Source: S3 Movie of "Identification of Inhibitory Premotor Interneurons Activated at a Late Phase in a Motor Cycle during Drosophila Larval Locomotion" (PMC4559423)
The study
The authors look for interneurons of the ventral nerve cord (VNC) that take part in crawling of third-instar Drosophila larvae. They study one class, called GVLIs, a pair of cells in each abdominal segment A1-A7, using anatomy, calcium imaging and artificial activation.

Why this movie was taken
A larva carrying R26F05-Gal4 and UAS-CsChrimson, a light-gated cation channel that depolarizes the cells expressing it, was dissected to expose the CNS and body wall. R26F05-Gal4 labels GVLIs in the abdominal VNC, plus a few cells in the brain and subesophageal ganglion. Blue light (488 nm laser) was applied to a small region spanning a few VNC neuromeres while muscle contraction waves were filmed (4x objective, CCD camera, dim white light). Single greyscale panel with no fluorescent marker. The printed label "OFF" presumably means no stimulating light ("ON", light applied). No scale bar or clock is seen in the frames checked; orientation and frame interval are not stated. Many frames are duplicates.

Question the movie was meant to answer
Does local light stimulation affect body-wall muscle movement, and if so where and when?

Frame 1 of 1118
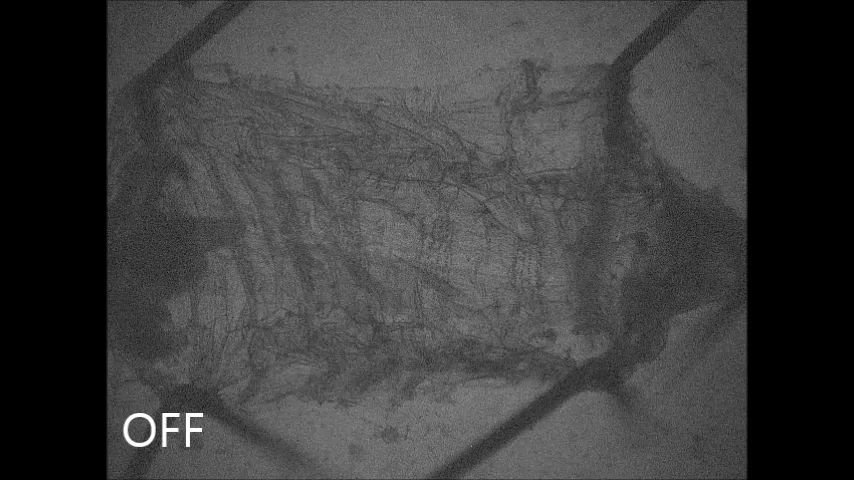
This is a larva opened flat, its body wall pinned at the corners, with the CNS left in place so that the motor circuit can still drive the muscles. Segmentally repeated muscles line the wall, and motor neurons in each VNC neuromere reach their own segment's muscles through peripheral nerves. From other work, isolated larval nerve cords still generate motor waves, passing from neuromere to neuromere: tail to head for forward crawling, head to tail for backward. Local interneurons set when each segment's motor neurons start and stop.

The experiment will depolarize CsChrimson-expressing GVLIs in a few neuromeres; 488 nm light is off the channel's red-shifted peak but still opens it. If GVLIs help end or restrain motor bursts, muscles of the lit segments should relax or the wave should stall there; if they excite, those segments should contract.

For now the label reads OFF, so the circuit is presumably running undriven. The stretched wall shows fine longitudinal fibres crossed by darker transverse bands, crowded toward one end and sparser toward the other. The crowding could be shortened segments, or simply folds and uneven pinning; one frame cannot tell. The CNS is not clearly resolved, and head and tail cannot yet be assigned.

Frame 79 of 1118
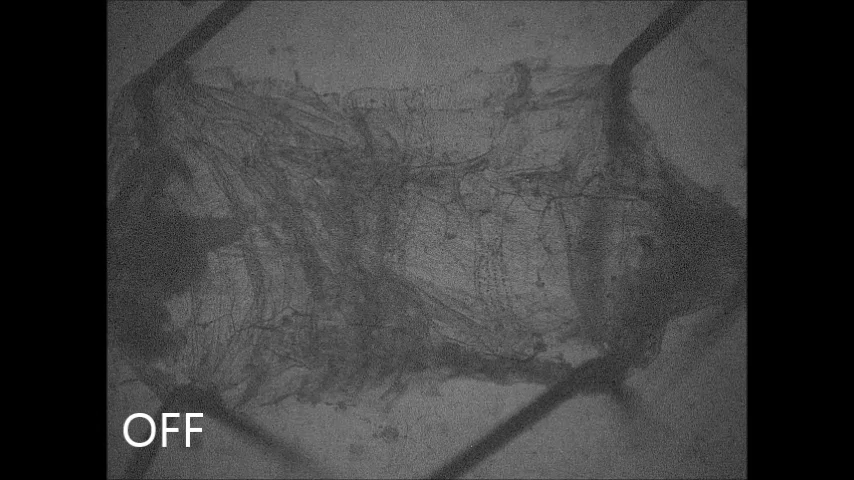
The motor circuit is running a contraction wave without stimulation: the label stays OFF while shortening passes from the sparsely banded end toward the crowded end. The wall barely moves at first. Then the transverse dotted rows, probably denticle belts that mark segments, draw closer together near the sparse end. Next, the middle segments bunch into a dense, dark zone as their muscles shorten and thicken, while the wall behind them reopens, pale and stretched.

That order, neighbour after neighbour, suggests motor neurons firing in successive neuromeres, with segments behind the front relaxing as their bursts end. The pale stretch is probably partly passive, because contracting segments pull on slack neighbours between fixed pins. A single pull from one site could also drag the wall, but it would not readily explain the early shortening and later re-lengthening near the sparse end.

This wave gives the undriven baseline. Without knowing head from tail, I cannot call it forward or backward. The crowding seen at the start was evidently not the peak of shortening there.

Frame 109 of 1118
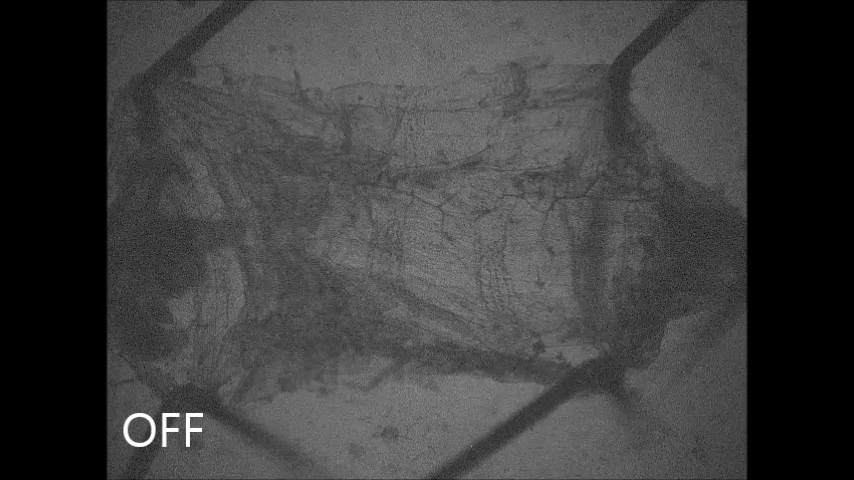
The wave keeps travelling toward the crowded end, still with the label OFF. The densely bunched zone, which had filled the middle of the body wall, now sits close against that end, and the pale segments ahead of it are squeezed into a narrower strip. Behind it, a dotted belt that was at the edge of the bunched zone emerges clearly, and pale wall opens on its far side: a segment that had been shortened is lengthening again. The belts nearer the sparse end hardly shift, so those segments have largely finished their turn.

The advance is steady, with no obvious pause. Shortening at the front while the rear re-lengthens fits motor neuron bursts starting in one neuromere as they end in the one behind. The endogenous circuit, probably including local inhibition, would time that ending, though GVLI activity cannot be seen here. Stretch from the shortened neighbours probably helps pull the relaxing segments open. This gives a baseline of unhindered progression for judging any stall under light.

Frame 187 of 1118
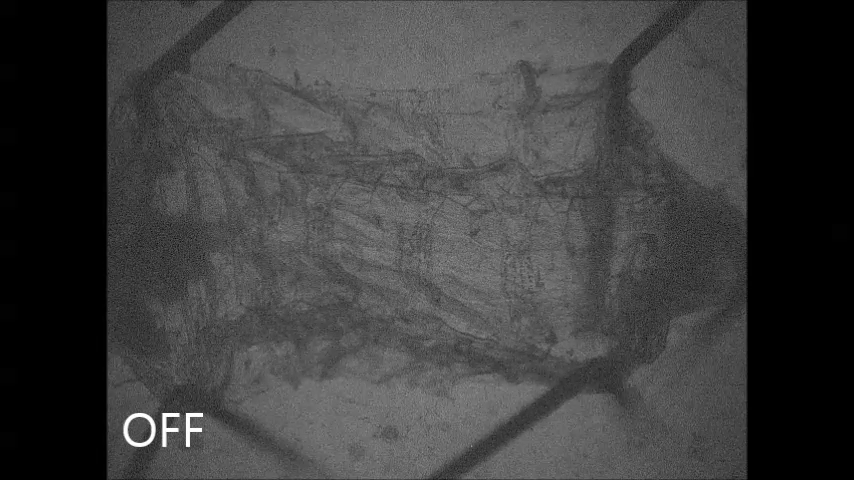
The wave runs to completion at the crowded end, and the body wall then relaxes, all with the label still OFF. First the last pale segments there are squeezed almost out of sight as the bunched zone closes on that end, so their muscles shorten in turn. Then the same region reopens: pale segments separated by dark bands reappear, while the dotted belts drift back toward the sparse end. The wave therefore neither stalled nor turned back partway.

Underneath, motor bursts in the last neuromeres have probably ended, leaving no active neighbour to hold the wall in tension. The oblique folds now crossing the middle segments fit slack wall recoiling once that pull is gone. The sparse-end segments narrow slightly, which could be this recoil or the first shortening of a new wave; a sustained spread of shortening from there would distinguish them. One complete undriven cycle, contraction through to relaxation, is now available for comparison.

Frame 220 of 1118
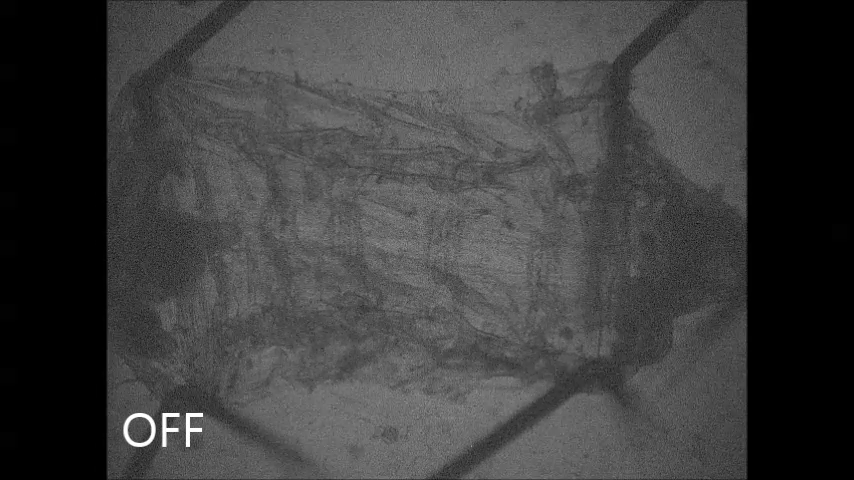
The motor circuit is probably starting a second undriven wave from the same sparse end. The denticle belts across the middle segments keep moving toward that end, and the belt nearest it closes on the dark band beyond, so the end segments are shortening. Passive recoil should slow as the wall settles; instead the middle belt speeds up slightly toward the end of the interval, which favours new motor neuron firing in the neuromeres serving that end. By then the middle belts have also passed the places where they lay before the first wave, so the wall is being pulled beyond its earlier rest length. This tips the question left open last time toward a new wave, although no dense bunched zone has formed in the middle yet.

The segments toward the crowded end lengthen, with their dark bands spreading apart, and straighter folds fan from the pinned corner on that side. Relaxed muscles there are probably being stretched by the pull from the far end, as happened before the first wave. The label stays OFF, so a restart here would reflect the circuit's own rhythm, not GVLI stimulation.

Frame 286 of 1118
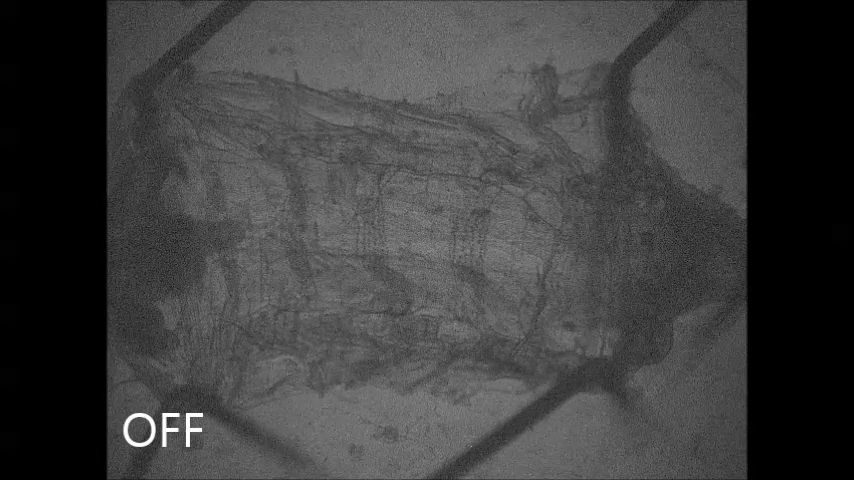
The second wave is building at the sparse end but has not yet spread into the middle. There the denticle belts keep moving toward that end, while the last segment before the dark band narrows and darkens until its pale gap is nearly gone, as expected if its muscles are shortening and thickening. The two middle belts travel together with almost constant spacing, so their segment is being towed rather than contracting. Toward the crowded end, the dark bands also shift along and the wall is drawn out straighter, consistent with passive stretch of relaxed muscle.

The belts' travel slows to about a third of its starting pace, so speed alone no longer separates firing from recoil. The belts now lie well beyond the positions they held before the first wave, however, and recoil to rest would not carry them that far. Tail muscles are probably holding near their short length against an increasingly taut wall while the circuit keeps that end active. The label is still OFF, so this slow build-up belongs to the undriven rhythm; a pause here could not be blamed on GVLI stimulation. Closing of the gap between the middle belts would mark propagation.

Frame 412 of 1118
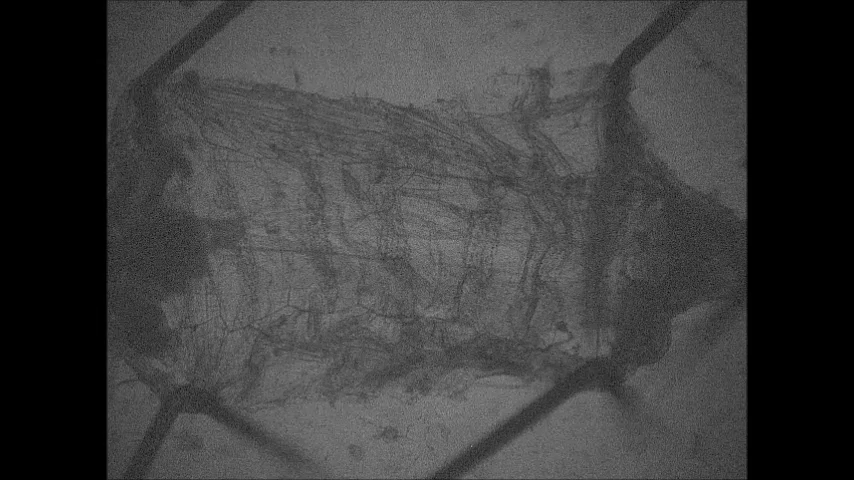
The second wave has left the sparse end and is entering the next segment. At first the belts go on being towed toward that end; late in the interval the line bounding the end segment reverses and moves headlong the other way, with the dark tail band following slightly. Pale, folded wall reopens behind that line and beyond the band, while the gap to the next denticle belt is narrower by roughly a third. One segment is thus lengthening as its neighbour shortens, as if motor bursts are ending in one neuromere and rising in the next. This supports the earlier reading of new firing over recoil.

The two middle belts have drawn together only slightly, so the front has probably just reached them. The crowded-end bands are pulled further out, consistent with stretch of relaxed muscle.

OFF has now disappeared, but no ON label or lit patch is visible, so stimulation cannot be confirmed. The handover was under way while OFF still showed, so GVLI activation did not start it. Any effect should appear as a stall or altered progression from here.

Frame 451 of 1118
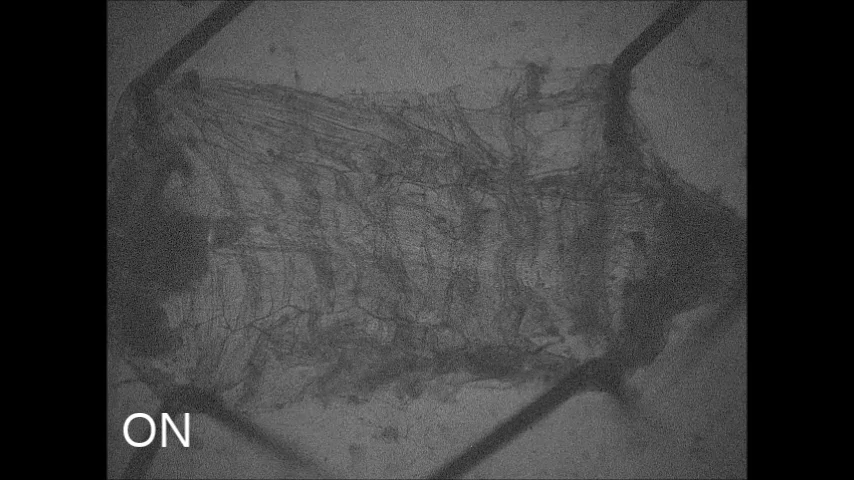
The second wave keeps advancing with stimulation now labelled ON. A small bright slit shows intermittently where a dark tongue joins the mass at the crowded end, probably the 488 nm laser on the nerve cord. The tongue's position and the fine nerve-like strands trailing from it fit a VNC, which would make the crowded end the head, the sparse end the tail, and these waves forward ones. That assignment is still tentative.

The belts near the tail shift only slightly at first. Later they move more quickly headward: pale wall widens behind them, and the next belts draw together into a darker zone. Segments there are probably shortening as their rear neighbours relax, so motor bursts are still being handed on under light. The headward bands barely move. The front has probably not reached muscles served by the lit neuromeres, so GVLI activation is not yet tested there. The slow start resembles this wave's undriven build-up and cannot be attributed to light.

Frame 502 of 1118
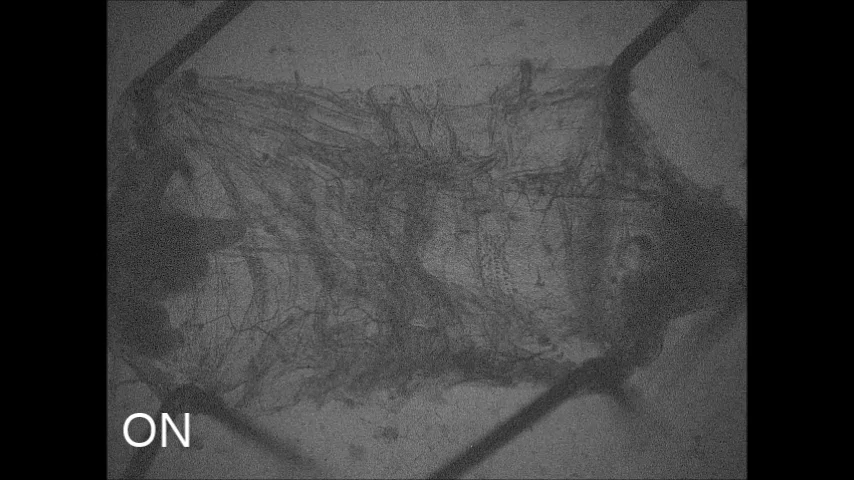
The second wave crosses into the middle segments under light, then slows there without stopping. The front first moves quickly: the belts nearest the tail swing headward, the next segments bunch into a dark, thick zone, and pale wall opens behind it. Motor bursts are thus probably still passing neuromere to neuromere, with relaxation following.

The slowing follows a return of the laser slit to the putative VNC, at about frames 475–484. The tail-side belts stop, the bands ahead are briefly released headward, and the dense zone drops to about a third of the speed at which the first undriven wave crossed the same wall. In the last few frames it begins to pick up again. Headward bands stay widely spaced, so their muscles have not clearly begun shortening.

This could be the first sign that CsChrimson-depolarized GVLIs are weakening or delaying the motor bursts due next, with partial escape once the flash has passed. Mechanical load from stretched anterior wall, or a brief hesitation intrinsic to the circuit, would look similar; one slowing cannot separate them. Light clearly does not halt handover in the posterior segments. If GVLI drive is responsible, further flashes should be followed by further slowing or loosening.

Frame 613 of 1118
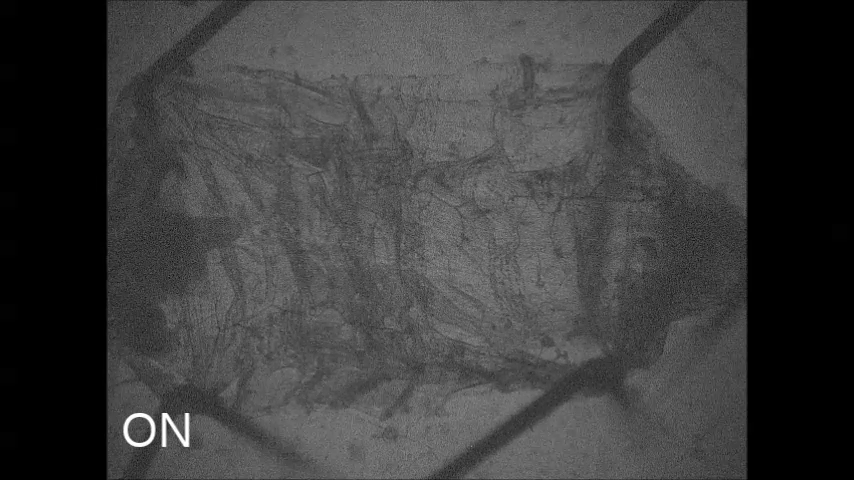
The second wave makes one last short advance, then stalls in the middle of the body wall and loosens step by step with the light. The laser slit returns to the putative VNC about every 31 frames, for some ten frames each time. The front lurches headward at about frames 502–512 and stops while the slit is lit. After the next two flashes, near 540 and 572, the bands on the head side move headward and the denticle belts behind move tailward at the same moment, so the contracted zone between them lengthens. After the first of these it partly shortens again before the next flash; after the second it keeps opening, and pale gaps separate its dark bands.

Opposite movement on the two sides rules out a shift of the preparation. Each flash thus probably releases the middle muscles for a while, with motor drive returning in between until it fails. No compact zone forms ahead. The unlit first wave went from this point to the head end within about 70 frames.

Relaxation timed to flashes fits GVLI-driven inhibition or early ending of motor bursts better than chance fading. Heating, or a direct effect of light, could share that timing.

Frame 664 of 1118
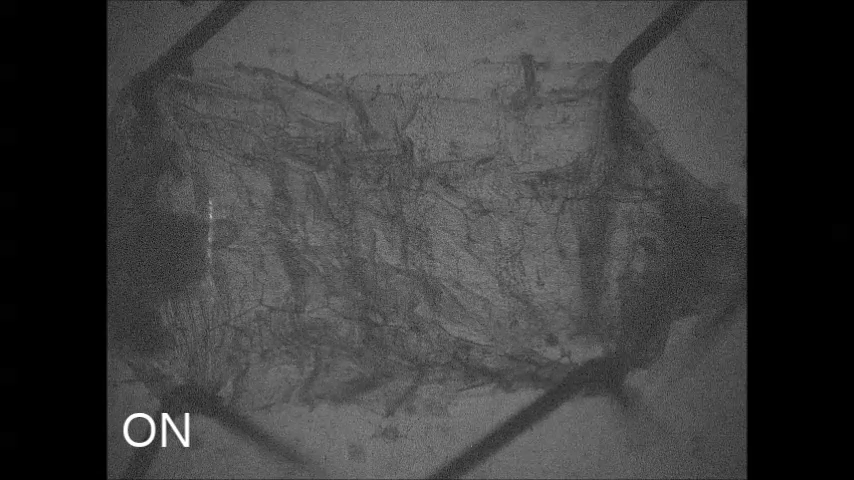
The second wave is dying out under light: the middle segments go on relaxing and nothing takes over ahead of them. The remaining dense zone does not travel as a compact front. The bands nearest the head ease headward, while the denticle belt behind the middle creeps slightly tailward, so the wall between them keeps lengthening, with a small extra step as the last flash arrives. Oblique creases spread across it, like the slack folds seen once the first wave had finished. The muscles holding that wall taut have thus probably lost their drive, leaving elastic recoil to do most of the moving.

The segments nearest the head stay pale and open, unlike in the first wave, so their motor neurons have probably not fired strongly. The bright slit reappears twice across the putative VNC, about one cord-width headward of its tip, and now visibly extends beyond the cord on both sides. That probably places light on abdominal neuromeres ahead of the last ones, but only the brightest part of the lit patch may be visible. This fits GVLI-driven termination or weakening of motor bursts there, with loss of handover to anterior neuromeres. Weak contraction hidden by recoil remains possible.

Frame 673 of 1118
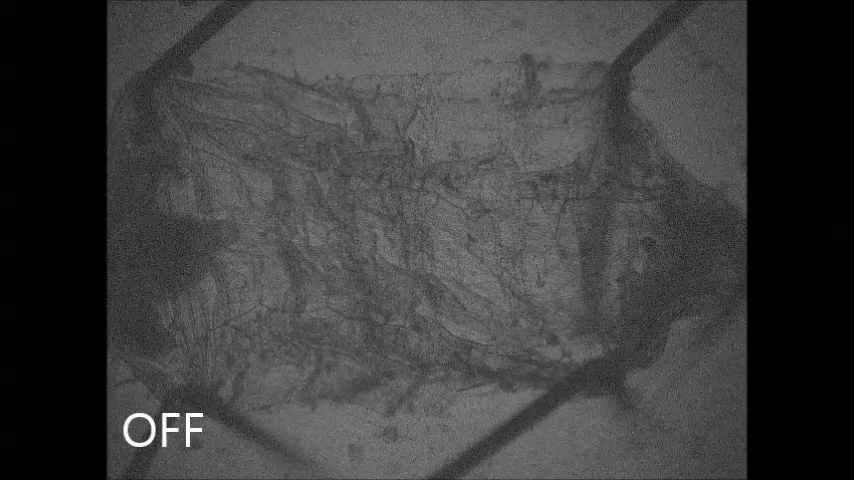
The motor circuit gives no visible response as the light goes off: the muscles stay relaxed, and no segment shortens or resumes the failed wave. The bright slit across the putative VNC is gone once the ON label disappears, and it stays absent as OFF appears. This strengthens its identification as the stimulating laser. The denticle belts, the slack oblique creases and the open segments near the head stay almost where they were.

CsChrimson should close soon after light ends, so GVLIs are probably losing their imposed drive. There is no immediate rebound contraction, so the stalled burst was probably not held ready just behind the lit neuromeres. By now that excitation has likely dissipated, and the circuit may need to build a fresh wave from the tail. This short interval cannot separate GVLI inhibition from spontaneous failure; a later wave crossing the middle to the head without light would favour inhibition.

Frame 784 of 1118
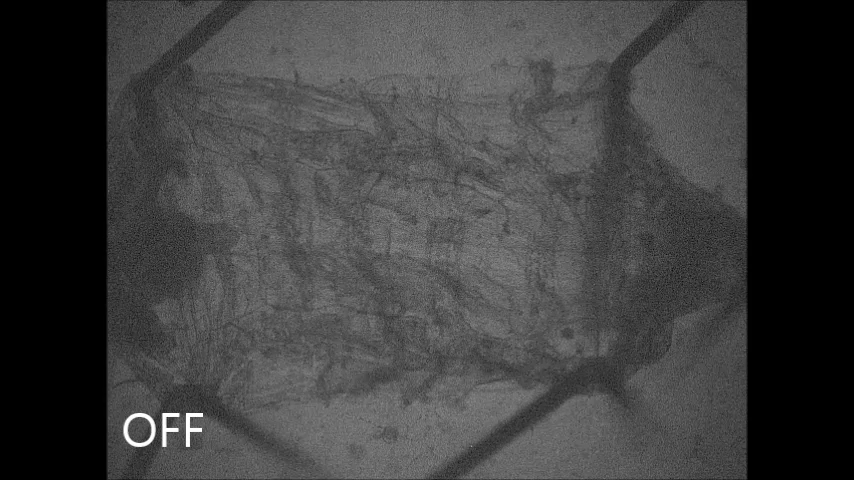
The motor circuit starts a third wave at the tail end, with the light still off, after first letting the old one go completely. Until about frame 715 the bands nearest the head go on drifting headward while the belts behind creep tailward, so the middle loosens a little further. No compact zone forms at the head end, so this is probably the last recoil rather than a resumed wave, though weak contraction there is possible. The wall then lies nearly still until about 748.

The denticle belts next turn tailward and speed up. The tail-most belt closes on the dark tail band, so that segment shortens, and the pale wall beyond the band narrows and darkens, as if muscles there are shortening and thickening too. The middle belt is towed along, and the slack oblique creases straighten into lengthwise folds as relaxed muscle ahead is pulled taut.

Acceleration after a pause favours fresh motor neuron firing over elastic recoil. The circuit thus restarts at the tail. In other work, waves halted by brief focal silencing of motor neurons resumed where they had stopped (PMC3247229); here the earlier excitation has probably dissipated. The rhythm generator has evidently survived stimulation.

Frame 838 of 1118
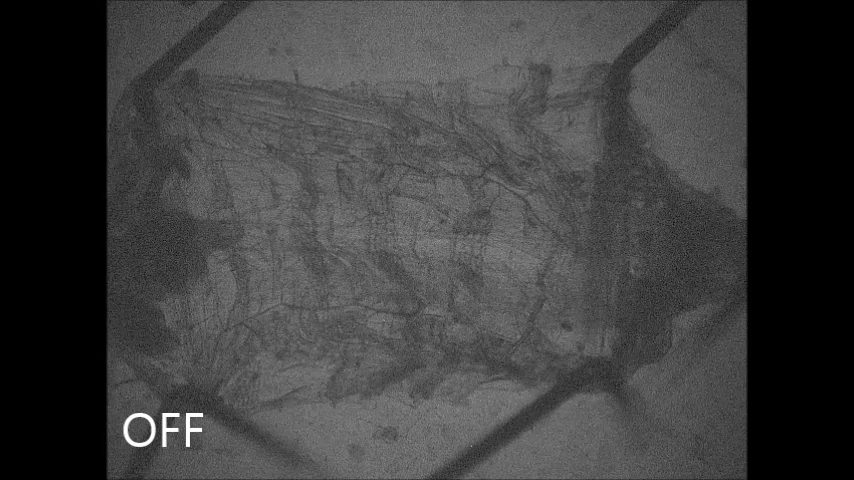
The third wave is gathering force in the tail segments, still without light, and has not yet been handed on. The middle denticle belts are towed tailward quickly at first, then nearly stop, with little change in spacing, so their own segment has barely begun to contract. The line bounding the end segment comes to rest close to the dark tail band without turning back. The tail muscles have thus probably reached about their shortest length and are holding it against the stretched wall. The space between that line and the middle belt is somewhat narrower than before, which may be the first shortening of the next segment, but nothing behind it re-lengthens yet.

Bands nearer the head keep moving tailward and the wall is drawn out into lengthwise folds, consistent with relaxed muscle being stretched passively. Tail neuromeres therefore still recruit motor neurons after stimulation. The belts' slowing here cannot be blamed on imposed GVLI drive, and resembles the undriven build-up before the second wave. The middle crossing, the real recovery test, has not yet happened.

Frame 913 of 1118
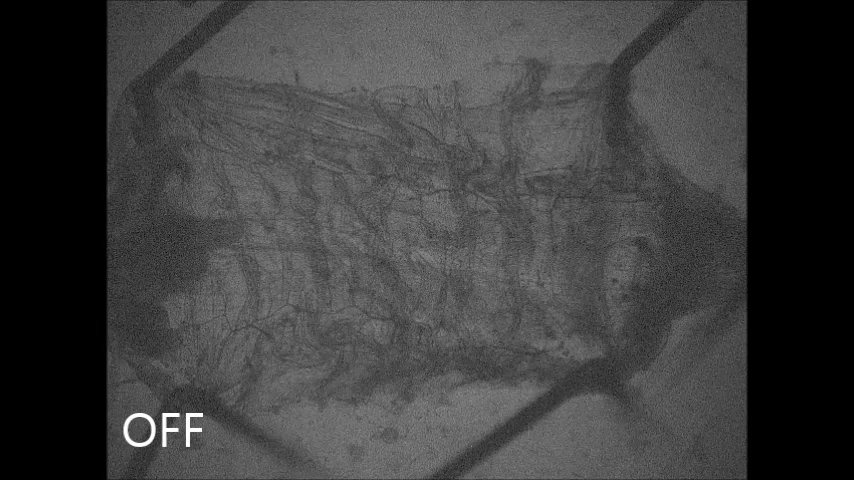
The third wave now clearly leaves the tail end, without light. The bounding line and middle denticle belts first creep a little further tailward or stand still, then reverse and move headward, fastest near the end.

Pale wall opens beyond the dark tail band. The band itself shifts headward, so it is probably a contracted fold of tail wall rather than a pinned edge. The tail-most muscles are thus lengthening as the next segments thicken into darker transverse bands, as if motor bursts are ending in the last neuromeres and rising ahead of them. Simple recoil would not readily explain that new bunching.

The belts' spacing narrows only modestly and the head-end bands barely follow, so the front has probably just reached the middle segments. Tail handover works again after stimulation, but it also worked under light; crossing the middle, where the second wave faded, remains the test of GVLI inhibition.

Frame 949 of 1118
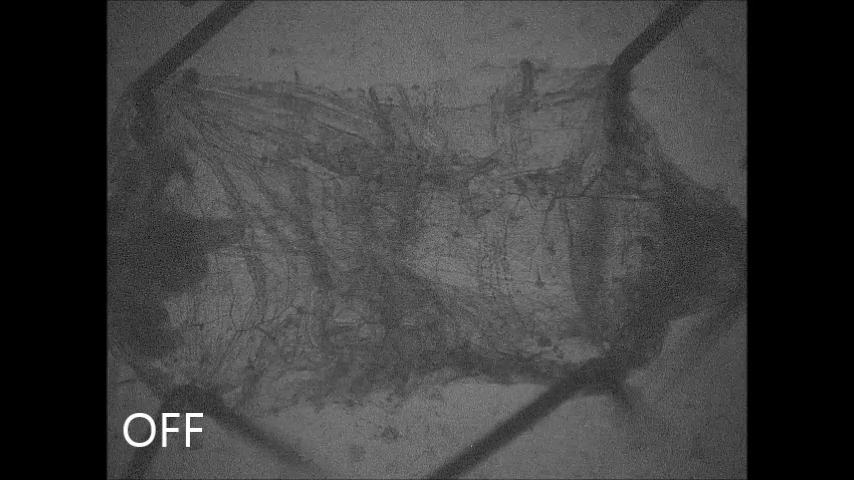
The third wave drives into the middle segments without light, keeping its force as it goes. Muscles there shorten and thicken into one dense zone, its dark bands bunching together, while pale wall opens behind it. The dotted denticle belt emerges from the zone's trailing side and then nearly stops, yet the dense zone's rear edge keeps moving headward. The segment between them is therefore lengthening, as expected if motor bursts end in one neuromere while the next ones fire.

Bands nearest the head barely move, or shift slightly tailward, consistent with relaxed muscle being stretched ahead of the front. Tension in that wall alone thus does not prevent entry into the middle.

The front is now roughly where the second wave slowed under light, and it is still advancing. This suggests handover is working there without imposed GVLI drive, but the second wave also reached this region before fading. Completion toward the head remains the deciding step.

